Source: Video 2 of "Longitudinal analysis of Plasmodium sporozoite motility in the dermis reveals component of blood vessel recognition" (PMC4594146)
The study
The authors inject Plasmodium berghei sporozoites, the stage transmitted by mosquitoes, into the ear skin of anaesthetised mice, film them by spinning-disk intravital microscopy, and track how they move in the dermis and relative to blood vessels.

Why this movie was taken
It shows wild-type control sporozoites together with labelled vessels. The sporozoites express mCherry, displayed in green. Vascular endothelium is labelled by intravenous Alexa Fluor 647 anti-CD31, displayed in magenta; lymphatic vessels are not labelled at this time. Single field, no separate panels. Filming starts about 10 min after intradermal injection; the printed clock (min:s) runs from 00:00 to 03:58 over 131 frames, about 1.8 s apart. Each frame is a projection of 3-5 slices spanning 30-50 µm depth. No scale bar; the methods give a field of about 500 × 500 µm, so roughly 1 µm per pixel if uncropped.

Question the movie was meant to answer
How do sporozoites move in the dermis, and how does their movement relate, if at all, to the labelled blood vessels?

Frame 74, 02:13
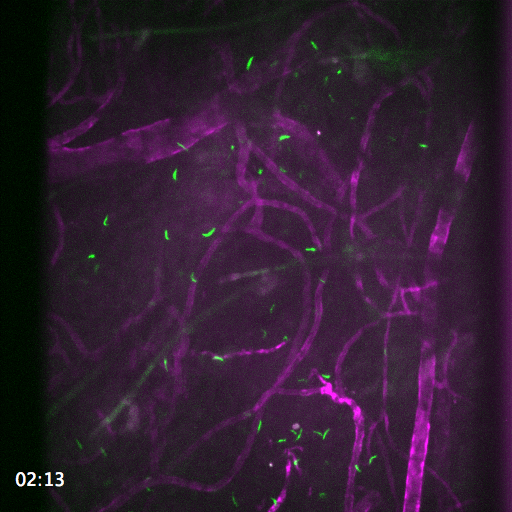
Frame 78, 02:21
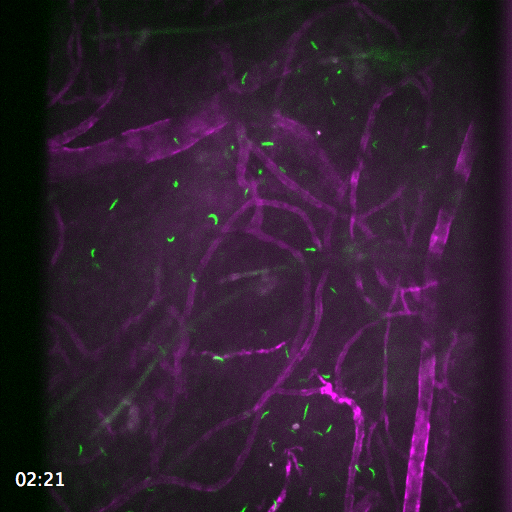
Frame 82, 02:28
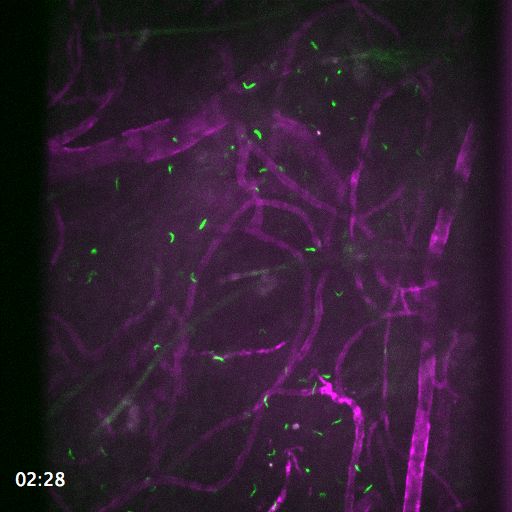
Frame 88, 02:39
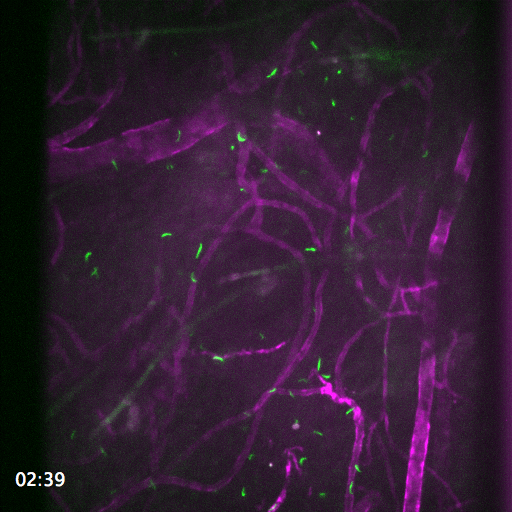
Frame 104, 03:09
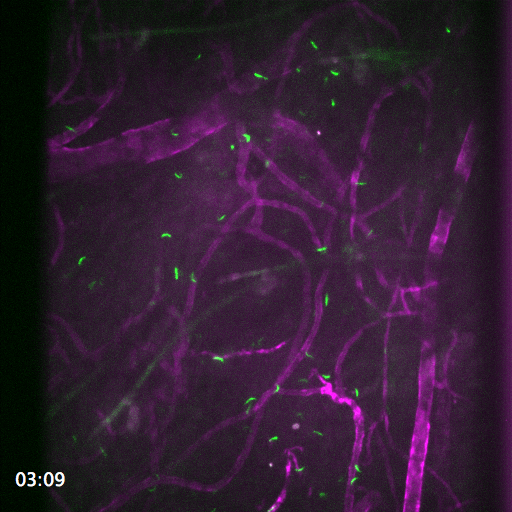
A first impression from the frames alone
A sporozoite straddles the wide vessel's wall, then stays inside the vessel outline to the end: the best candidate for slow entry or wall lodging. Seen: a thin, dim body lies almost crosswise over the lower wall at about 02:13. It shortens to a compact spot inside the outline by 02:21, unfolds into a faint crescent around 02:39-02:48, pivots repeatedly, and ends as a small spot near the upper wall. It never leaves the outline for about 95 s, whereas a later visitor crosses the same vessel in about 30 s. Slow, narrow passage followed by confined pivoting fits a parasite held in the wall, beneath the basement membrane, or adhered to the luminal face under slow flow. Simply lying above or below the vessel also fits. Entry scored only by sudden transport in flow would miss such a state.

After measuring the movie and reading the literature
Parasite circles over a vessel; entry not shown
One malaria parasite slid across the edge of a wide skin vessel and, for the rest of the film, circled and rested over it; parasites away from vessels circle just as often in these films, and nothing in the flattened movie shows whether this one was in the wall, in the blood, or simply above or below the vessel.

The test that would decide this finding, the parasite's depth relative to the vessel walls, cannot be run: slices are flattened into one plane before tracking, and the vessel image is a single frozen frame for all 131 frames. What follows concerns one sporozoite.

The track is real. A thin, dim sporozoite reaches the lower edge of the wide vessel from outside at frames 72-74, lies across it, and is inside the outline by frame 75. It is linked in 59 of 59 frames, with no neighbour nearer than 16.8 px, and stays over the vessel about 104 s. Tissue drift is at most 0.35 px.

Its behaviour differs from the first description. It crosses the edge at full length and gliding speed with no pause at the wall line, then rests as a compact spot for about 15 s, circles, and rests again. The "pivoting" is circular gliding, 981 degrees in total with 97% of steps in one sense. After frame 79 its centre stays at least 7 px from both wall edges and ends about 10 px from the upper one, so those edges do not confine it. Fading and shortening suggest tilt or a depth change; squeezing is untested.

Circling does not need a vessel. A detector that recovers this sporozoite finds one-sense circling in 7 of 36 gliding tracks over vessels and 20 of 93 away from them, across four movies. This cuts both ways: circling over an outline is no evidence of entry, but these counts also do not show that the vessel caused it. In a smaller check only 1 of 5 comparison tracks circled cleanly, the neighbour just outside this vessel. Turning sense, a possible depth cue, was mixed in both places.

In favour of slow entry, the authors' own invasion example in Video 7 lingers within a vessel outline before vanishing. Ours never vanishes or drifts along the vessel.

The paper covers the behaviour. Figure 2A is this movie, with loops here drawn as vascular. The text says sporozoites circle on vessels, slow, and often do not enter, and entry includes visual entry followed by disappearance. PMC10205706 describes the same slow circular mode as probing before entry. Lymphatics are unlabelled, so an overlapping one is not excluded.

Extraluminal gliding over or under the vessel is most likely (about 82%). Wall lodging (about 9%) and the luminal face (about 5%) remain open without specific support. Nothing new is demonstrated.

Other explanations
(1) Held in the wall, beneath the basement membrane: about 9%. For: crosswise approach, a rest of about 15 s inside the line, and the authors' Video 7 'blood vessel invasion' body stays within a vessel outline from about f60 to f150 before vanishing (1 event; automated track 69 s at an assumed 1.1 s/frame). That long stay is real support for slow entry existing. Against: no arrest at the wall line, rest >=9 px inside it, free circling. These are weak, since the projected line is only the vessel's side edge. Basement membrane and depth tests cannot be run.
(2) On the luminal face: about 5%. For: not excludable. Against: no drift along the vessel in about 104 s; in PMC10205706 the minority not entering within 10 um of the last slow point moved <15 um inside before being swept off. Flow in this vessel is untested.
(3) Linking error or drift: about 2%; 59/59 frames linked, drift <=0.35 px.
(4) Unlabelled lymphatic lying over or under the vessel: about 2%. CD31 leaves lymphatics unlabelled, so it cannot be ruled out; the sideways drift the authors score is absent.
Shortening and dimming: inferred tilt or out-of-plane motion; the neighbour outside the vessel shows compact and crescent forms too. Squeezing is untested.

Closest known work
Nearest: PMC4594146 (opened, source): same movie, this position drawn as vascular track, circling on vessels described; it does not propose wall lodging.
PMC10205706 (opened): at vessels sporozoites switch to a subdiffusive, circular low-motility mode; 88% of invasions lie within 10 um of the last slow point, the rest move <15 um inside first; circular motion is also seen in non-invaders. Same: slow local circling. Differs: entry scored when flushed by flow.
PMC8033530 (opened): three species frequently circle CD31 vessels; entry scored by sudden speed and disappearance.
PMC3116815 (opened): circular, meandering and non-motile patterns in ear skin.
PMC4594263 (not opened): commentary.
Left as new: nothing demonstrated; only the untested wall or luminal reading of one track.

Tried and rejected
Identity swap: rejected. Drift as cause of apparent entry: rejected, <=0.35 px. CD31 change under the body: void, channel frozen; zero-drift registration in a check is void for the same reason. Turning sense as a depth cue: rejected. A check's list of 46 gliding tracks: not used as a control, since it includes fragments and near-immobile bodies and 'outside' there means outside this one vessel only; its linker also understates crossings of the wide vessel, so the montage was used. A check residence list: rough screen only, some rows are text or immobile objects. A check: vessel masks are thresholds on the projection, frame intervals of Videos 5-7 are approximate, and tracks are fragments, not hand-checked. Scale: methods give about 1 um/px, but the Fig 2A bar may imply less, so sizes are in pixels.

